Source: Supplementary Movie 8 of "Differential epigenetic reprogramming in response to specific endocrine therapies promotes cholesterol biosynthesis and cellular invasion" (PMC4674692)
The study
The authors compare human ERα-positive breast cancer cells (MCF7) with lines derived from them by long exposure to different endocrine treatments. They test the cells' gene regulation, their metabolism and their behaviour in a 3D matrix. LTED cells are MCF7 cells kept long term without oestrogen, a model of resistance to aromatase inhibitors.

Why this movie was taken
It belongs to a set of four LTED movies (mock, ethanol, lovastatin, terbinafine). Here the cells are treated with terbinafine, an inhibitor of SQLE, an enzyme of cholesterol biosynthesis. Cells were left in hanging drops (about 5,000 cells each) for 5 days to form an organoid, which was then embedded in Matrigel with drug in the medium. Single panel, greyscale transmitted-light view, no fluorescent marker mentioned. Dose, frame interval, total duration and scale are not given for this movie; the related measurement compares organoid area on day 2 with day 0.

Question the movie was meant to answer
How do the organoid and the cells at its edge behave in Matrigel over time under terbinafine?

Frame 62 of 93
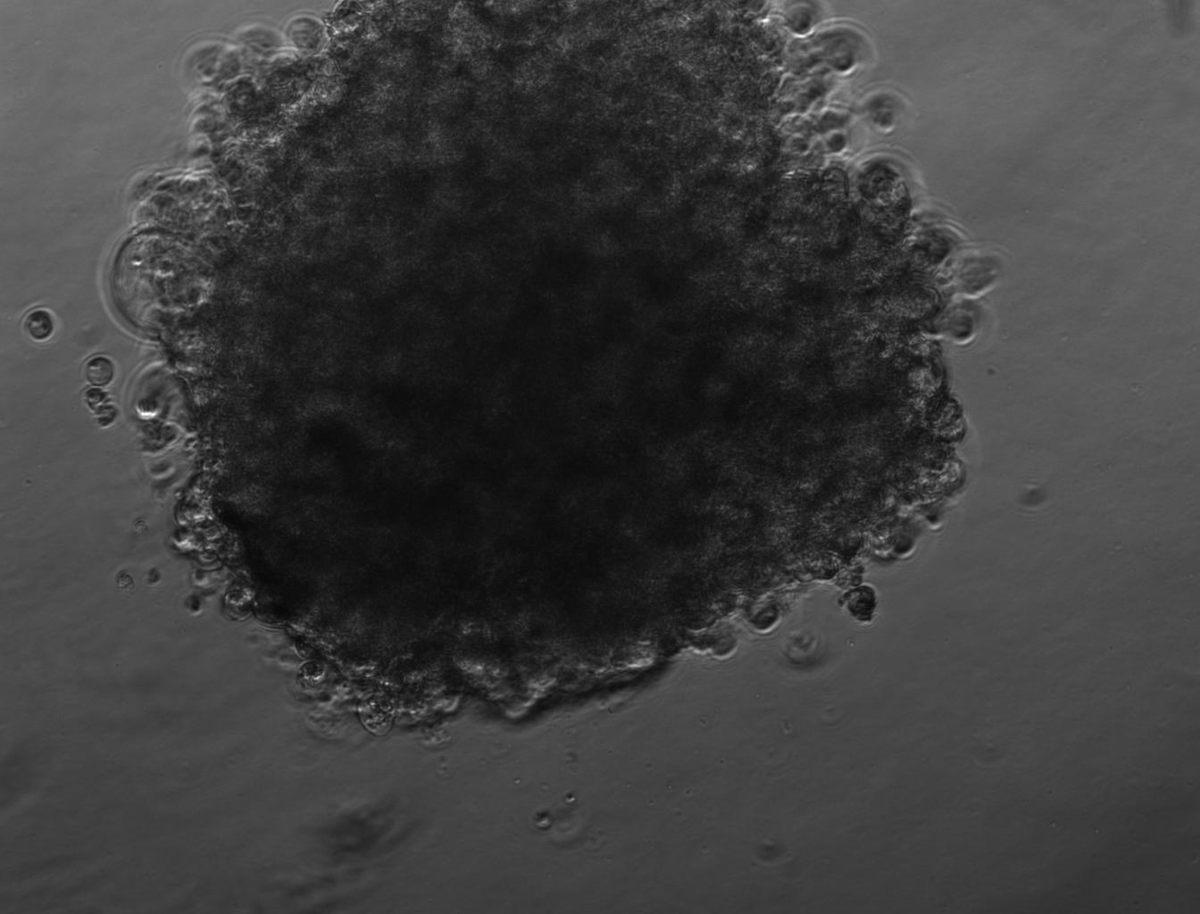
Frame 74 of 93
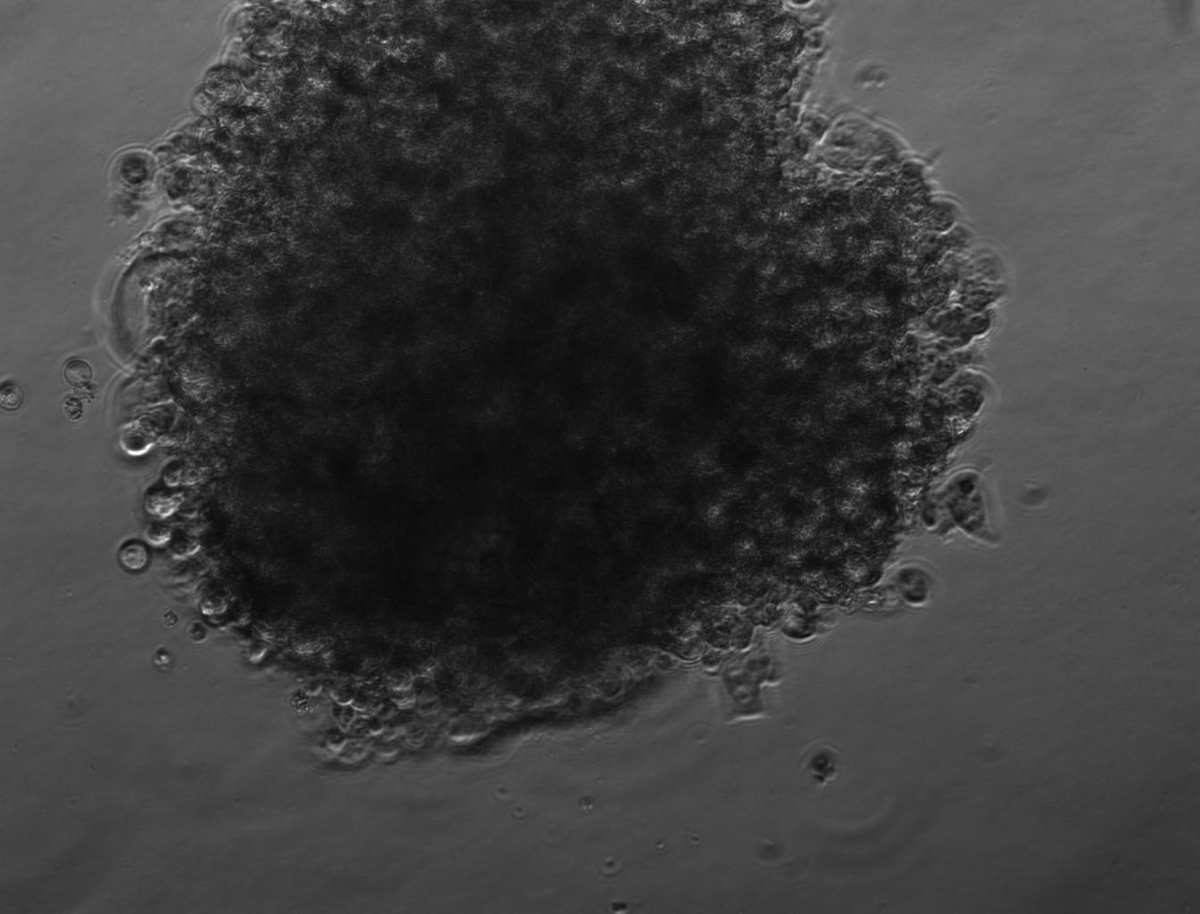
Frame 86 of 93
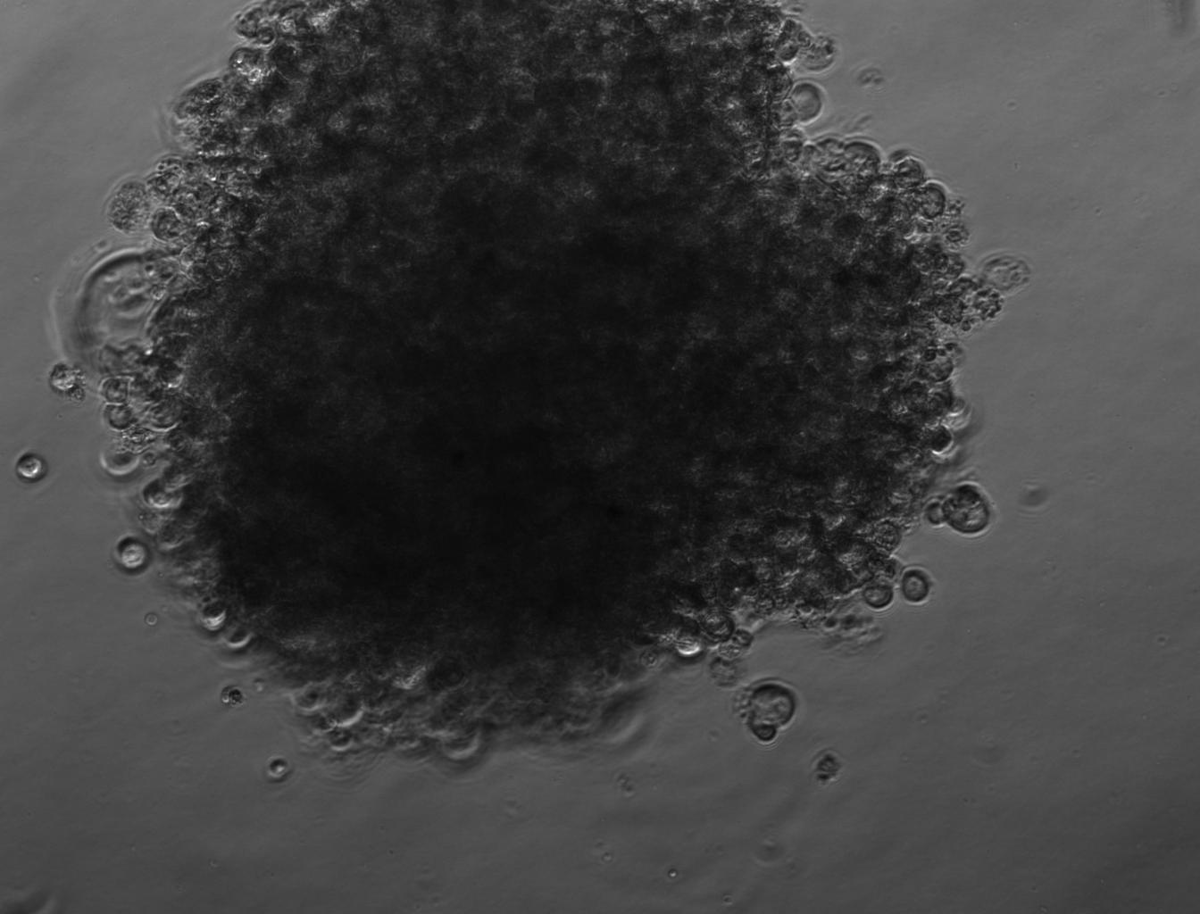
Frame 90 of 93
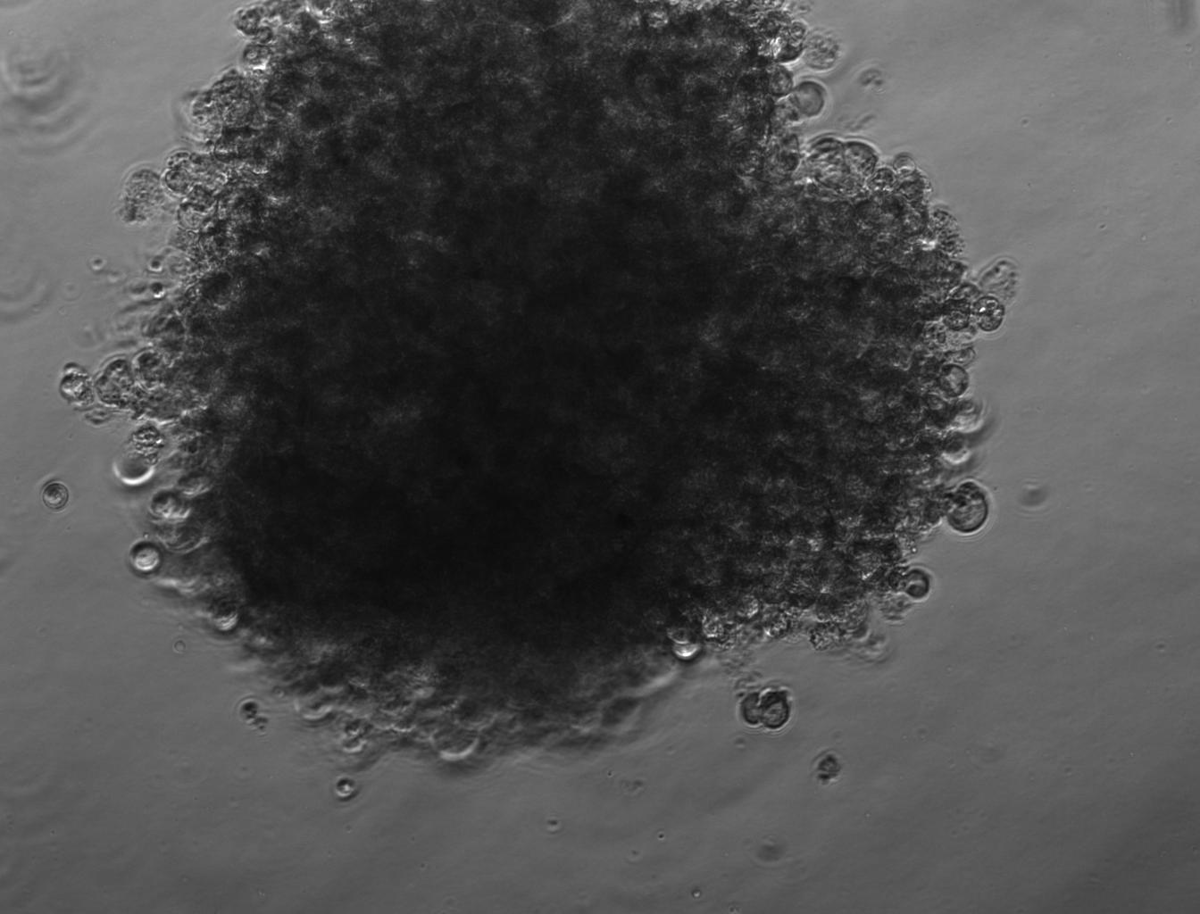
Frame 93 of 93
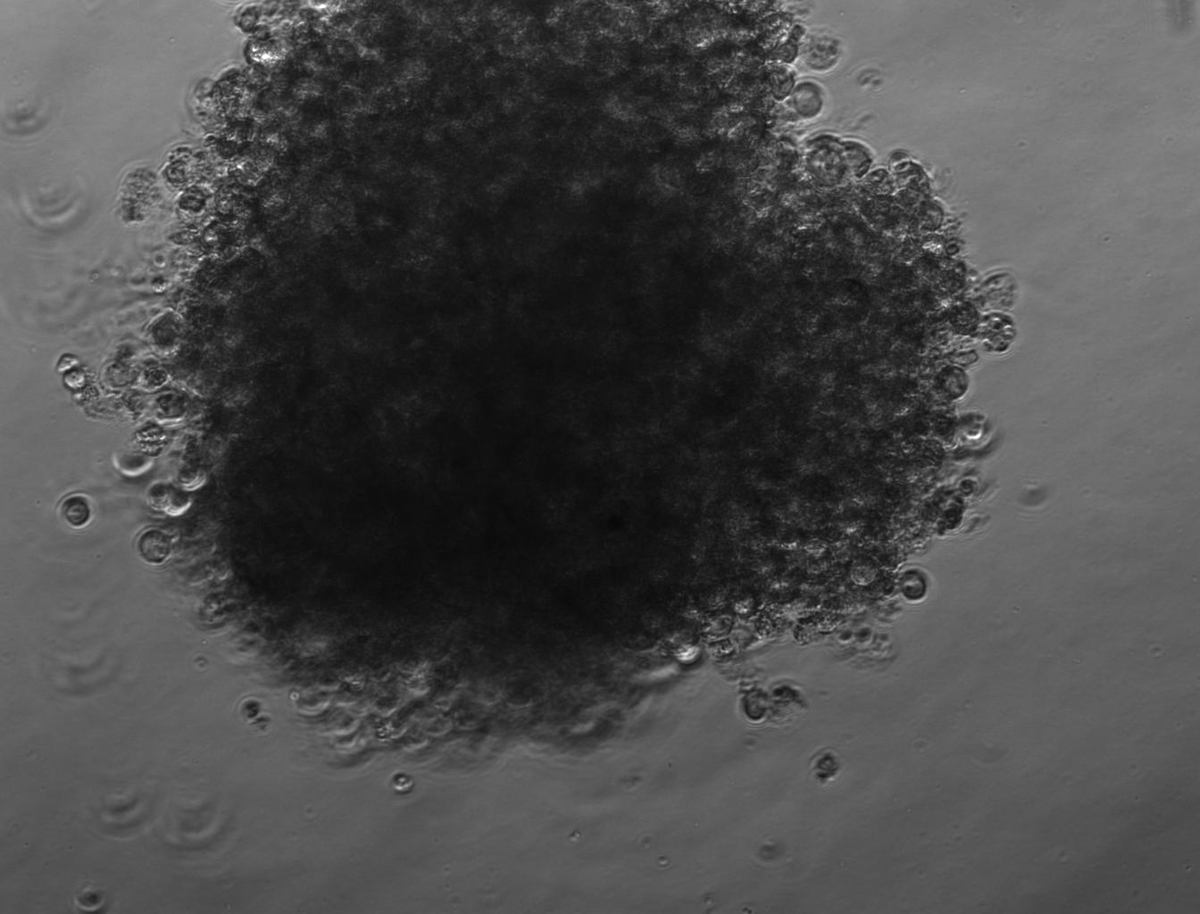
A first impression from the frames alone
Protrusion followed by death repeats in one sector of the edge. Seen: a projection forms at frames 58 to 61, is dark and compact at 62, is replaced by a granular cloud at 64 and has faded by about 66 to 69. Nearby, the wedge is spread at 74, round from 77 to 90 and collapsed by 93. The square-ended column detaches, respreads near frame 82, rounds up, and one of its bodies is ragged by 93. The earlier notes treated the first projection and the first disintegrating cell separately; position and timing suggest they are the same cells. Inference: edge cells that reach out may be especially vulnerable, through membrane demand under blocked sterol synthesis, loss of neighbour contact, or squalene build-up. Alternatively, failing cells are extruded and protrude only passively.

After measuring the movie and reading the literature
Some edge cells collapse, spread or not
In one drug-treated breast cancer cell ball, two of three reported edge projections were cells that spread, rounded and then collapsed, but the third was already breaking up as it emerged and two neighbours not seen to spread collapsed too, so reaching out is not shown to be the cause.

The test this claim most needs, a blind comparison of death in protruding and non-protruding rim cells across movies, could not be run: most rim cells cannot be followed, and there is no death marker. What follows concerns a few cells in one sector of one organoid.

Of three reported projections, two are cells that spread and later collapse; the third is not. In the first event cells bulge at frame 57, and by 59-60 the projection is already vesicles, dark granules and a pale bleb. At 63-65 a dark vesiculated sphere sits beside a granular cloud; by 66 the sphere is gone. This looks like a failing cell being shed, the first reader's own alternative.

The wedge has a broad flat edge at 70-74, rounds, stays round to 90 and collapses at 91. The column emerges at 72-74 and separates; its distal body respreads at 80-84 and is ragged at 92, and its proximal body is a ghost at 86. Correlation with the previous frame is 0.40 for the wedge at 91, with debris at 0.97. For the distal body contrast falls from 0.37 to 0.24, although its correlation had dipped earlier too.

Is reaching out the cause? All three followed bodies from clear lamellae collapsed, which favours the idea. But both followed neighbours with no lamella seen also collapsed, at 83 and 86, earlier than the wedge and distal body. Their history before about 78 is unknown. A briefly pointed detached cell survives, as do detached cells on the left. The wedge waits about 13 frames between rounding and collapse. These cells were chosen by eye, so no rate follows.

In all three closely viewed LTED comparison movies, blebbing, granular or ragged bodies protrude: mock at 58-65 and 78, lovastatin, ethanol. The full spread-round-collapse order was established in none, which partial sampling cannot turn into absence. Pointed projections last in ethanol and recur in mock, so terbinafine may impair maintenance of spreading; that is untested.

My best account, at about 55%, is late failure and shedding of edge cells in this sector, overlaid on short-lived spreading. Death is inferred from shape; squalene build-up, sterol lack and lost contact are not separated.

The source passages read and Figure 6 give bulk area only: ratio 1.0 under terbinafine, 2.2 in ethanol. The nearest opened paper shows less breast spheroid invasion after cholesterol depletion; SQLE inhibition is known to kill some lung cancer cells. What remains new is small: the order of events in a few cells.

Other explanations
1. Reaching out makes a cell vulnerable under blocked sterol synthesis (first reader): about 15%. For: 3 of 3 bodies from clear lamellae collapsed. Against: event 1 has no healthy reach; 2 of 2 neighbours without a lamella seen collapsed earlier; long delay; no denominator; one organoid. 
2. Death after lost neighbour or matrix contact: about 20%. For: column bodies are separating when they fail. Against: one detached round cell here and at least two at the left rim stay intact to about frame 93. 
3. Squalene toxicity against sterol lack: not testable here, no rescue or upstream block; known in a subset of small cell lung cancer lines (PMC6327044). 
4. Focus, splice or brightness artefact: under 5% for the main collapses. Brightness steps fall at 84, 88, 90, while debris holds 0.96-0.97 at 91-92. Against this dismissal: the rim defocuses late and the neighbour collapses lie close to the step at 84. 
5. Mitotic rounding of the wedge cell: under 5%; about 13 frames round, no daughters seen.

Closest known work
Nearest opened paper: PMC10782689 (passages read). Cholesterol depletion with mbCD reduces 3D Matrigel invasion of four breast cancer spheroid lines, including luminal T-47D. Same: assay type and direction. Different: agent, lines, bulk measures; the passages read do not link single protruding cells to death. Left as new: only the frame-by-frame order in a few cells of one terbinafine organoid. 
PMC4674692 (source, passages and Figure 6 opened): same movie and drug, bulk area only. 
PMC6327044 (passages opened): SQLE inhibition by NB-598 kills a subset of small cell lung cancer lines via squalene build-up; same target, different cells, no protrusion. 
Not opened, abstract only: PMC10706654 (lovastatin apoptosis in pancreatic cancer cells); PMC9465044 (apoptotic extrusion from breast acini under shear).

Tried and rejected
Patch correlation as an automatic death detector: separates the wedge collapse at 91 from debris but also falls with movement or tracker slips (wedge 86, refractile rim cell 81 and 84, distal column 90), so every call was checked by eye. A whole-rim frame-to-frame comparison of the four LTED movies returned no output and is not used. Blind death rates were not possible. End frames of ethanol (92) and lovastatin (93) resemble the start image and mock frame 67 is nearly black; these are not used as evidence.

